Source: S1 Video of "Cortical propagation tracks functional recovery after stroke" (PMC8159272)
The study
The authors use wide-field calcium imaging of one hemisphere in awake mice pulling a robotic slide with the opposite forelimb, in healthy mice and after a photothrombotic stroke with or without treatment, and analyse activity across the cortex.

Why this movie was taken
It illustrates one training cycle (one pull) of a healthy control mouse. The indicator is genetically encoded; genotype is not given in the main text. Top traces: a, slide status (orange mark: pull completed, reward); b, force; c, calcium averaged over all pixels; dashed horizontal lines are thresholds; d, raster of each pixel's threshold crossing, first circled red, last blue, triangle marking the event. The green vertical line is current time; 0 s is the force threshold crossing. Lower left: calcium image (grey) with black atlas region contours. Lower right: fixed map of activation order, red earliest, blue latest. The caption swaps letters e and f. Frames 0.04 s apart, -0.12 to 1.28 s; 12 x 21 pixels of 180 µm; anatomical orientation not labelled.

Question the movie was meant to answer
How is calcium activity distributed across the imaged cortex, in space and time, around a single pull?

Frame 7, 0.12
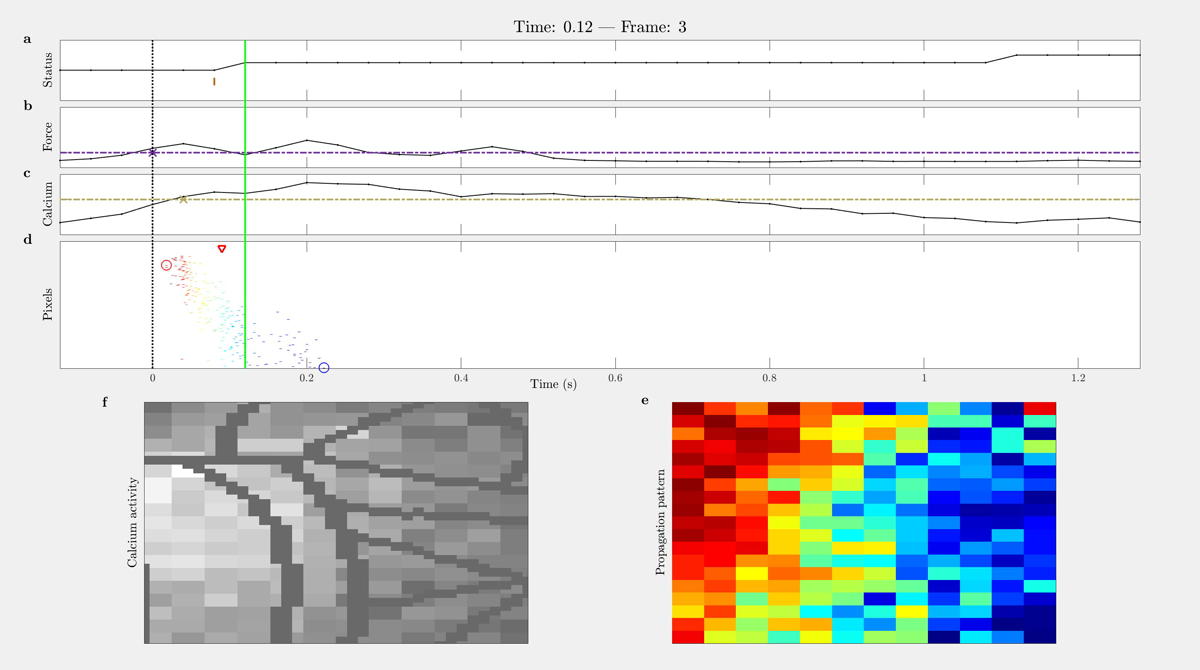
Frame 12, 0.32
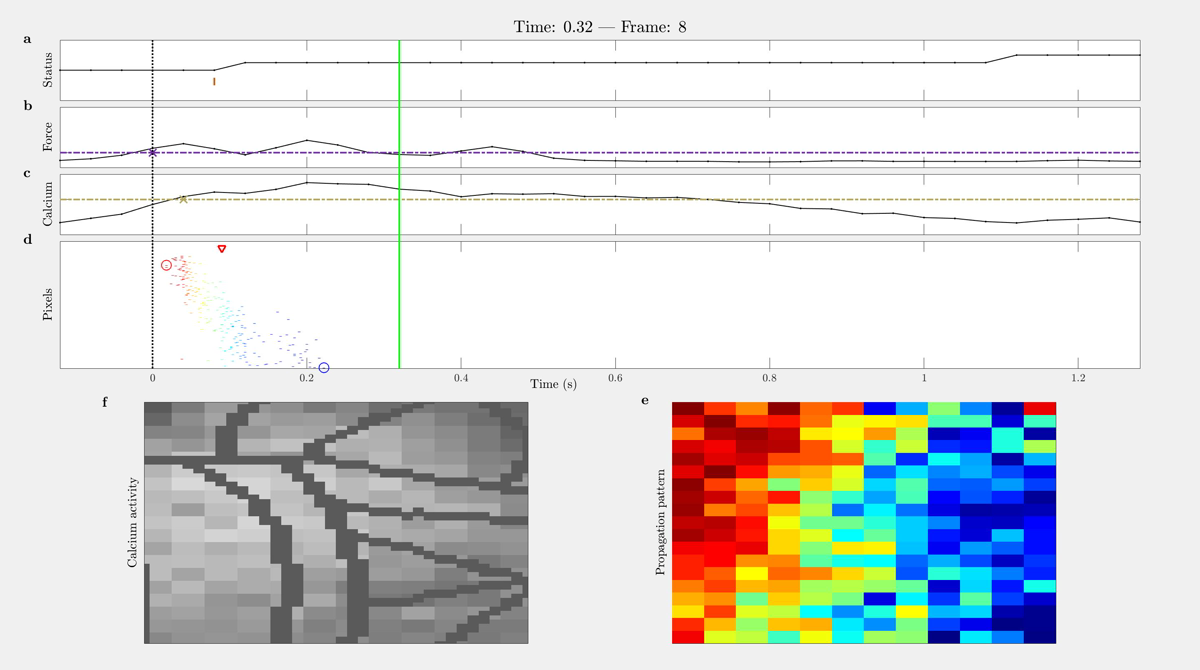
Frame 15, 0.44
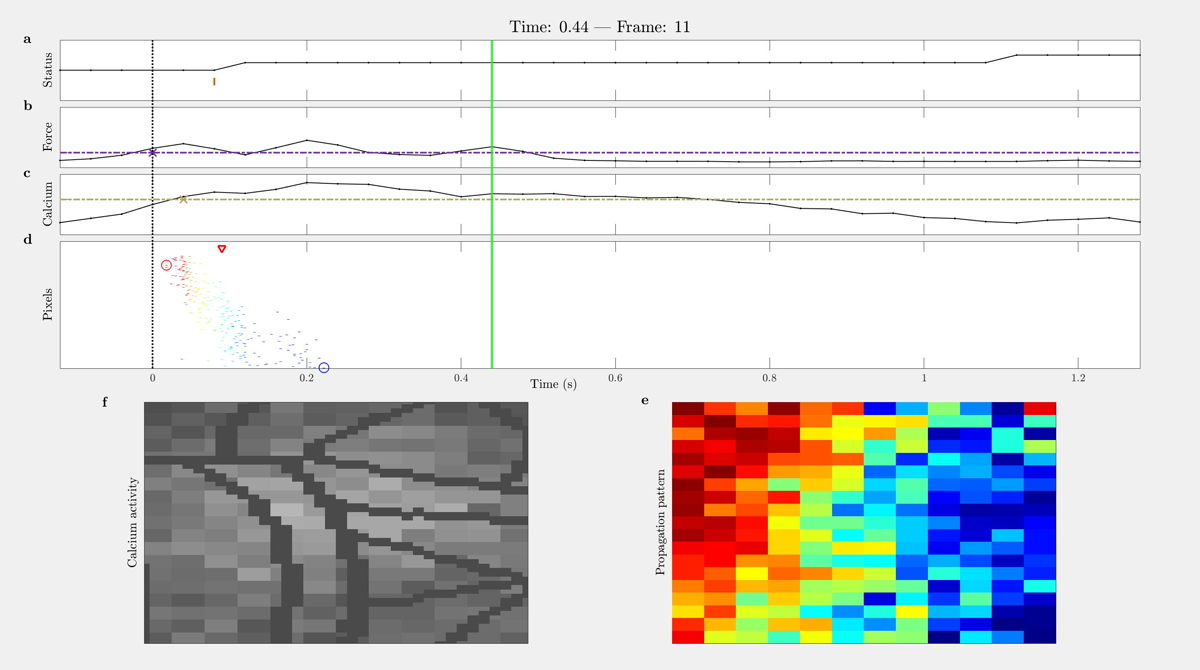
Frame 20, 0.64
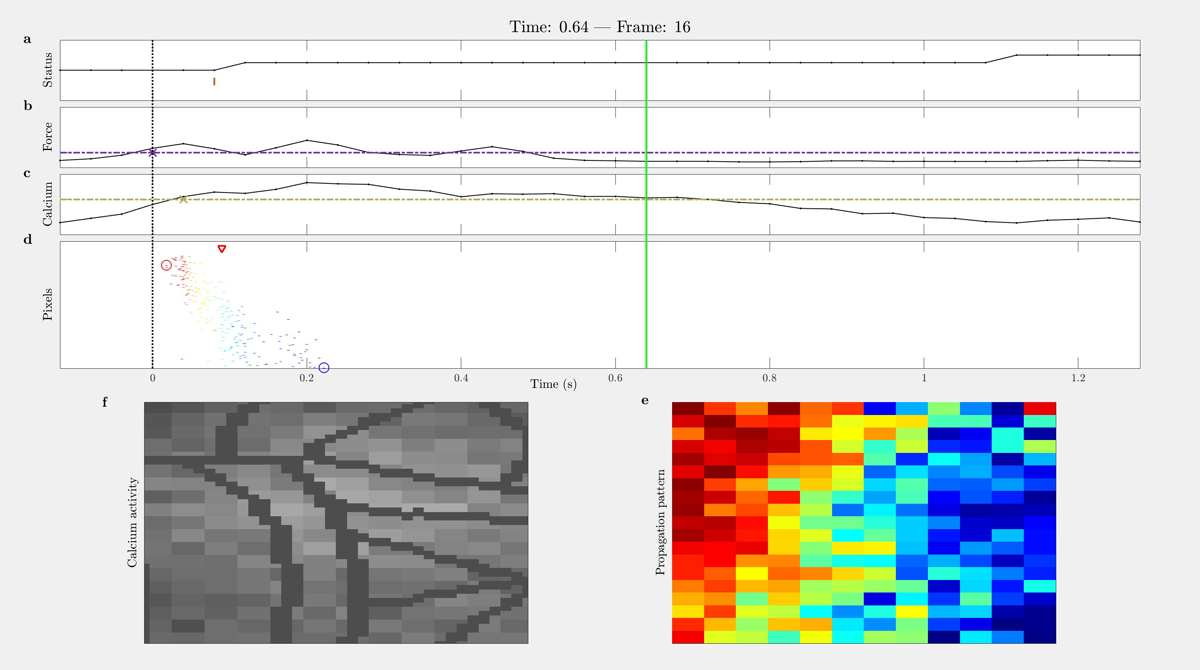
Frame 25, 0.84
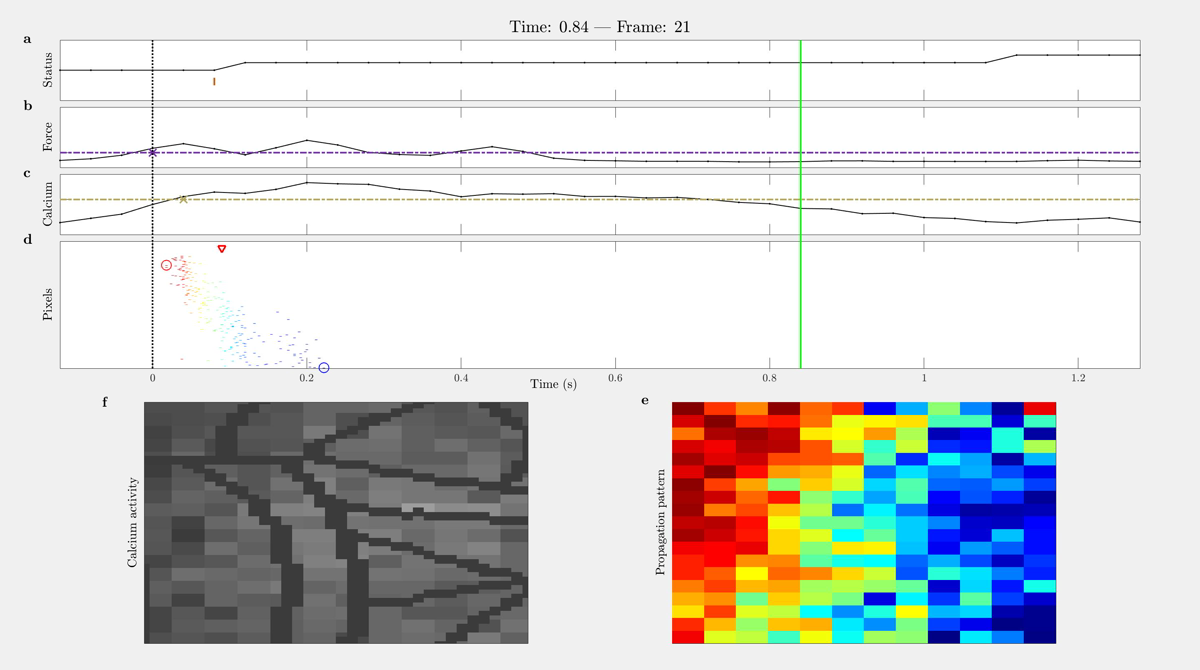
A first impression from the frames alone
The focus of activity drifts slowly outward for over half a second, well after recruitment has ended. The brightest tissue is medial at 0.08-0.12 s and sits near the edge of the strip around 0.20 s. It lies in the strip and presumed trunk area at 0.36-0.56 s and is weighted toward trunk and parietal areas by 0.68-0.84 s. All pixels had crossed threshold by about 0.22 s, so the activation map cannot show this later shift. The cortex may pass through a slow sequence of states, for example from movement engagement to body and posture processing. Alternatively, areas with fixed positions may simply decay at different rates, which would look like drift. A blood-absorption signal spreading from the midline is a third possibility.

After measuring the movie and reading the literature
Midline cortex fades first; outer cortex lingers
In one pull by one mouse, the brightest part of the imaged cortex shifts away from the midline for over half a second, mostly because midline tissue flares and fades early while outer tissue holds a lower, flatter signal for longer; a weak moving component and a blood-absorption contribution cannot be excluded.

First, what cannot be tested: this is one pull by one mouse, with no second movie and no blood-absorption channel. Everything below is about that event.

The shift is real. Brightness is weighted to the midline at 0.08 s (rho with column -0.88), balanced at 0.40 s and weighted outward at 0.84 s (+0.51). It is not steady, stalling between about 0.40 and 0.60 s. Within-frame ranks do not depend on display scaling, which matters because the panel is 40 ms behind its clock and frames before the tenth have higher gain.

Most of it is unequal fading. Midline tissue rises high and falls to half by 0.60 s; outer tissue rises less, holds a plateau and reaches half at 0.83 s. All 67 lateral blocks reach half-fall later than the medial median, and none of 54 medial blocks is as late as the lateral median. Of 208 blocks, 200 have peaked by 0.32 s. Three fixed zones beat one common course and two delay models in 40 of 40 held-out splits. At equal mean brightness the map is medial on the way up and lateral on the way down, so amplitude differences alone fail.

Several results limit this. Eight lateral blocks peak late, and trunk rows brighten again by 16 grey levels at 0.44-0.48 s, though medial cortex also rises a little. My test for late brightening would miss bumps of 10 levels and most of 20. The relative pattern is not a single standing one; its component ratio, 0.237, falls in the range of simulated moving bumps, although several fixed patterns give the same. Zones improve held-out error by only 12%, and shared fluctuations handicap delay models. I therefore put mainly fixed areas at about 70% and a moving component at about 20%.

The cause is untested. Longer engagement of trunk and parietal cortex is plausible. But one 505 nm channel was used, with z-scoring and three-second detrending, and I found no haemodynamic correction; uncorrected signals can be dominated by blood later in a response.

The paper partly shows this: Fig 1C plots the same pull to 0.4 s, already lateral, described as propagation that agrees with onset order. Figs 2-6 measure onsets only. Areas with transient and sustained courses are known in another task (PMC8285666). What remains new is small: the shift outlasts onset order, to about 0.84 s. The deposited pulls could show whether an order of fading repeats.

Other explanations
(1) Moving source, alone or on top of fixed areas: about 20%. For: strip is intermediate, peak column steps 1 to 5 to 8, lateral signal rises until 0.32 s, 8 of 67 lateral blocks peak later, and a check rejects a single standing pattern. Against: delay models lose in 40 of 40 held-out splits and linear delay fits worse than zero in-sample at every speed tried. No block of 208 exceeds its 0.28 s level by more than 17 grey levels at 0.36-0.84 s, but this has limited weight: the test finds the known rise from 0.12 to 0.28 s in 183 of 208 blocks, yet an added bump of 10 levels at 0.52 s is found in 0 of 67 lateral blocks, 20 levels in 11, 30 levels in 45. Only large late brightening is excluded. (2) Haemodynamic absorption: sole cause about 10%, some contribution about 50%. One 505 nm LED and no reflectance channel described, no correction found by word search. PMC5003860: an uncorrected Thy1-GCaMP response is dominated by negative contrast 1.7 s after stimulus onset. Medial dimming by 0.32-0.40 s seems early for blood (established knowledge, not measured). (3) Three-second detrending and z-scoring: contribution about 30%. They may deepen late medial undershoot, but the crossover at 0.40 s comes while mean calcium is above threshold. (4) Display scaling: real, but cannot change within-frame signs or ranks.

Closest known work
Nearest: PMC8159272 (source, opened in passages): same pull to 0.4 s, read as propagation, measured by onset only. Left as new: the shift continues to about 0.84 s after onset order has ended, and in this event is mainly unequal fading. Nearest outside the source: PMC8285666 (passages opened): areas with rapid suppression and others with sustained activation, including limb/trunk and PPC rise tied to preparatory movement, in a whisker-lick task with tdTomato controls; same general kind, different task. PMC9114305 (passages opened): same laboratory, line and task, 12 parcels; passages read give no region-wise decay. PMC13313688 (passages opened): tone evokes A1, then RSC, then secondary motor activity; no late lateral residue described there. PMC9671502 (passages opened): lever pull, pre-movement activity. PMC5003860 (passages opened): haemodynamic contamination. PMC7142160, PMC8385384: abstracts only. Makino 2017 not found by search; probably the source's ref. 20, known only through its text.

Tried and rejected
Withdrawn: my first title, that nothing travels outward; checks do not support so wide a claim. Went against my reading: single standing pattern rejected; late-brightening test nearly blind below 20-30 grey levels; 8 of 67 lateral blocks peak late and trunk rows rebrighten at 0.44-0.48 s by 16 levels; zones explain only 12% more held-out error than a common course; columns 7-11 show no clear internal reversal and columns 0-3 grade internally (rho up to 0.62), so hard zone borders are a simplification. Two-component NMF was degenerate (centroid r 0.27), replaced by SVD (two fixed maps r 0.97) and zones. Early grey levels taken at face value were wrong because gain changes before frame 10, so half-fall values in a check are in uncorrected clock time. Offset-plus-gain of one course gave centroid r 0.85 and failed at matched brightness.

